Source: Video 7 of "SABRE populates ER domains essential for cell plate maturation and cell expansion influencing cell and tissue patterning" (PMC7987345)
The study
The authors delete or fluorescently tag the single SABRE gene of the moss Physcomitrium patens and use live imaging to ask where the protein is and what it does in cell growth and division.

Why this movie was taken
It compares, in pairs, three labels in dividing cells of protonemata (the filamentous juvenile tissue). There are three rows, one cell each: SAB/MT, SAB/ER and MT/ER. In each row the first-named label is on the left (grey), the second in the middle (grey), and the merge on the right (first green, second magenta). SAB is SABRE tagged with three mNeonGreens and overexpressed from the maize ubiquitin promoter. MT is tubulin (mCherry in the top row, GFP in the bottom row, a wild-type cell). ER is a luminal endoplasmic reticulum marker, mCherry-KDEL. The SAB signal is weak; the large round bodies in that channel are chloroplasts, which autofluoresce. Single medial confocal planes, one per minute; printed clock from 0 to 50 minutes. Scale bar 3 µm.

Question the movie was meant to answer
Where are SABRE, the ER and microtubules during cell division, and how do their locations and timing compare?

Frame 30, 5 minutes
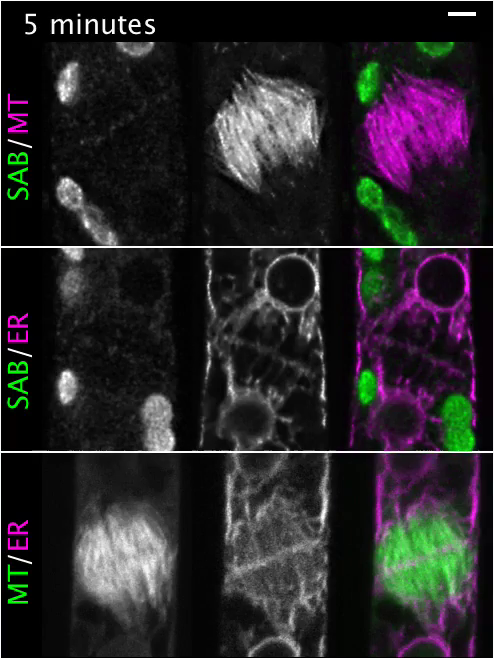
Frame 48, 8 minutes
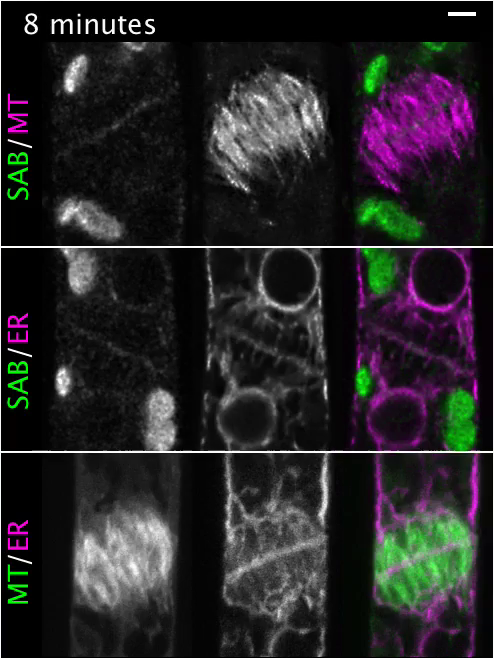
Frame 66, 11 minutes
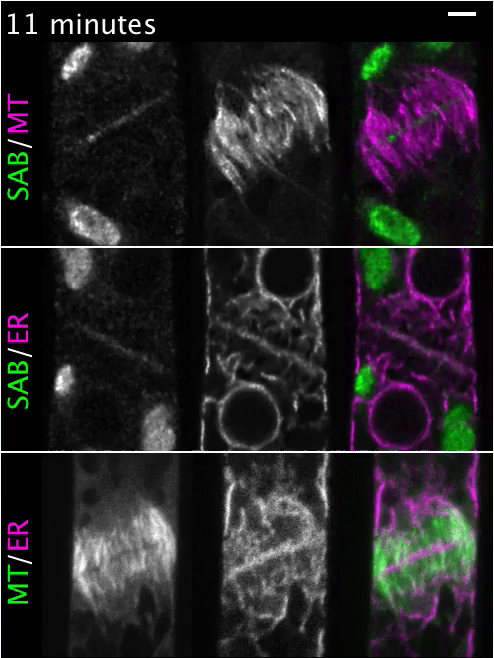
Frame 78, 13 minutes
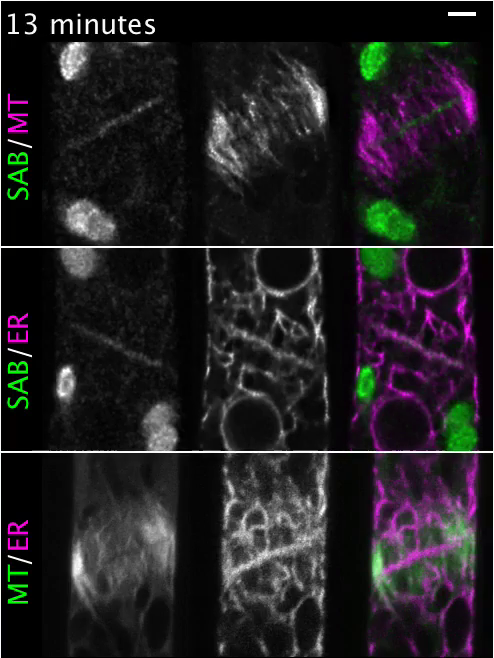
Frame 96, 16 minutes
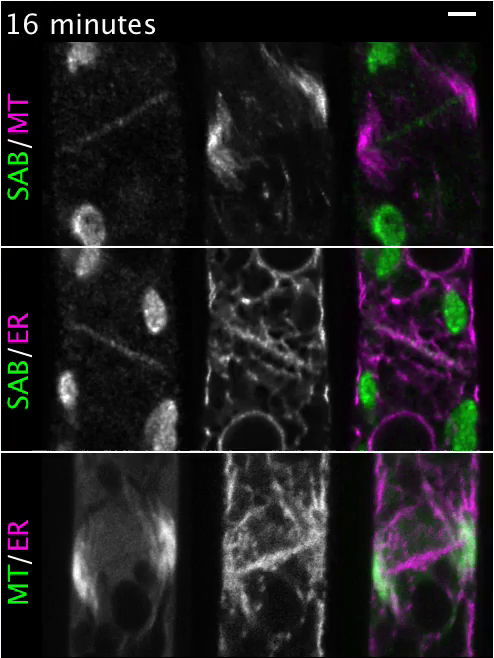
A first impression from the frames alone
Overexpressed SABRE marks only the ER at the division plane, not the brighter ER elsewhere. Seen: a SABRE line follows the tilted plane ER from about 4 minutes. The daughter nuclear rims and side-wall ER, which are as bright or brighter in KDEL, carry no comparable SABRE line. Inference: SABRE does not simply load onto ER in proportion to its amount, even when driven from a strong promoter. Something at the plane must recruit or retain it, such as plate membrane, an ER-plate contact site or a local lipid. Established: SABRE-family proteins are related to bridge-like lipid transfer proteins, so a role in moving lipid between ER and growing plate is worth testing. The movie does not show such transfer.

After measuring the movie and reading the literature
SABRE concentrates on dividing-plane ER, faintly elsewhere
In the one dividing moss cell that could be measured, overexpressed SABRE was about three to five times denser, relative to a marker of the endoplasmic reticulum (ER), at the forming wall than around the new nuclei or elsewhere, but it was not absent from that other ER.

The limits first: every ratio here comes from one overexpressing cell. No untagged dividing control exists in the movies, and native SABRE was not available with ER in division.

SABRE is a large protein linked to the endoplasmic reticulum (ER). The question is whether it simply follows ER abundance or is concentrated where the new wall forms. The first reader saw a SABRE line on the division-plane ER but no comparable line on nuclear rims or side-wall ER.

I registered the panels, masked chloroplasts, fitted plane and nuclei, and measured each signal above its flanks. At the plane, SABRE rose from 18 to 35 grey levels and the ER marker KDEL from 32 to 70, ratio 0.51-0.57. At the lower nuclear rim KDEL was 46-60 but SABRE only 5-6, ratio 0.10-0.14. The plane ratio was higher at 15 of 15 time points from 6 to 20 minutes. A pixel regression gave 0.29-0.35 at the plane against 0.06-0.11 elsewhere. Relative enrichment is therefore three- to fivefold in this cell, and the pattern is visible by eye in both further published cells.

'Only' is wrong, and 'no comparable line' is too strong. The upper nuclear rim carries 55-79% of the plane's absolute SABRE contrast at 7-10 minutes, low only relative to its very bright KDEL; the published panel shows this faint ring. At interphase, cortical ER clearly carries SABRE: local correlation 0.63 against 0.25 flipped. The plane ratio is also lower at 2-3 minutes and late. Part of the weak non-plane signal could be bleed-through.

Bleed-through cannot make the plane line: brighter ER gives less green, and the line appears in the tubulin cell where red is depleted on it. Membrane-to-lumen geometry is an unlikely sole cause, since tubules and nuclear envelope share a low slope.

What holds SABRE at the plane is untested. ER-plate contact, plate membrane and specialised ER all fit. SABRE and ER centres coincide early; late, the ER band widens more than SABRE, and along the plate their spots barely match.

The paper already makes the biological point: its title says SABRE populates ER domains, its discussion says a fraction of the ER and suggests recruitment through ER-plasma membrane contacts, and Fig. 5A shows the contrast. The animal homologue BLTP2 similarly combines diffuse ER signal with contact-site enrichment, and the family assignment is published. Only a one-cell ratio is added, so novelty and interest are low.

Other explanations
1) Equal SABRE on all ER, hidden by weak signal. For: the upper rim has 55-79% of the plane's absolute SAB at 7-10 min. Against: per KDEL the gap stays 4-fold or more at every well-fitted point, and 3.1-4.8 fold by slope. About 0.07.
2) Bleed-through or plate autofluorescence. Bleed-through cannot make the plane line but may explain part of the non-plane slope. Plate autofluorescence was not tested: no untagged dividing cell. The signal is punctate at the plate and fades late. About 0.05.
3) Geometry: KDEL fills lumen, SABRE sits on membrane. Against: internal tubules and the flat nuclear envelope share a low slope. Highly constricted ER at the plane remains possible. About 0.15.
4) SABRE on plate vesicles or membrane beside the ER. For: late (42-50 min) the ER band is wider (10 vs 8.5 px, difference 2, CI 1-3), SAB off-centre by 0.3 px; spot-to-spot SAB/ER correlation along the plate is only 0.15 (shifted 0.02±0.22 SD). Against: centres coincide earlier and cortical SABRE tracks ER. About 0.25.
5) Overexpression artefact. Against: the paper reports similar pattern and normal growth. Plate enrichment with the native tag was not seen in the figures opened, so this is untested here.

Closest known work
Nearest: PMC7987345 (source; opened): same movie, same conclusion that SABRE occupies ER subdomains and accumulates at the plate, same contact-site suggestion. Left as new: only the plane/rim/internal/wall ratios, in one cell.
PMC12406788 (BLTP2, animal homologue; passages opened): diffuse on ER plus enrichment at ER-PM contacts via FAM102 adaptors and PI(4,5)P2, including when overexpressed. Same kind of selective enrichment; no plant or cell plate data.
PMC7613979 (passages opened): places plant SABRE/KIP/APT1 in the Hobbit family of bridge-like lipid transfer proteins; sequence and structure only.
PMC9644274 (passages opened): citing Knox et al. 2015 (not opened), reticulons RTN3/RTN6 are in primary plasmodesmata at cytokinesis. Different protein and species.
PMC6680132 (MCTPs; abstract only): ER-PM tethers at plasmodesmata.

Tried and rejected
A first plane fit masked the plate itself and failed; redone with a higher threshold, with the fit at 20 min set by hand. Hough circles found false nuclei; replaced by a rim search, whose fits at 5 and 20-22 min (lower) and 4, 5, 8 and 11 min (upper, radius outlying or few samples) are doubtful; the 8 min upper value agrees with its neighbours. Spot-by-spot matching along the plate was too weak to use. Top-row fits at 0-3 and 42-45 min locked on other structures. The late width difference cannot assign SABRE to plate membrane at confocal resolution.

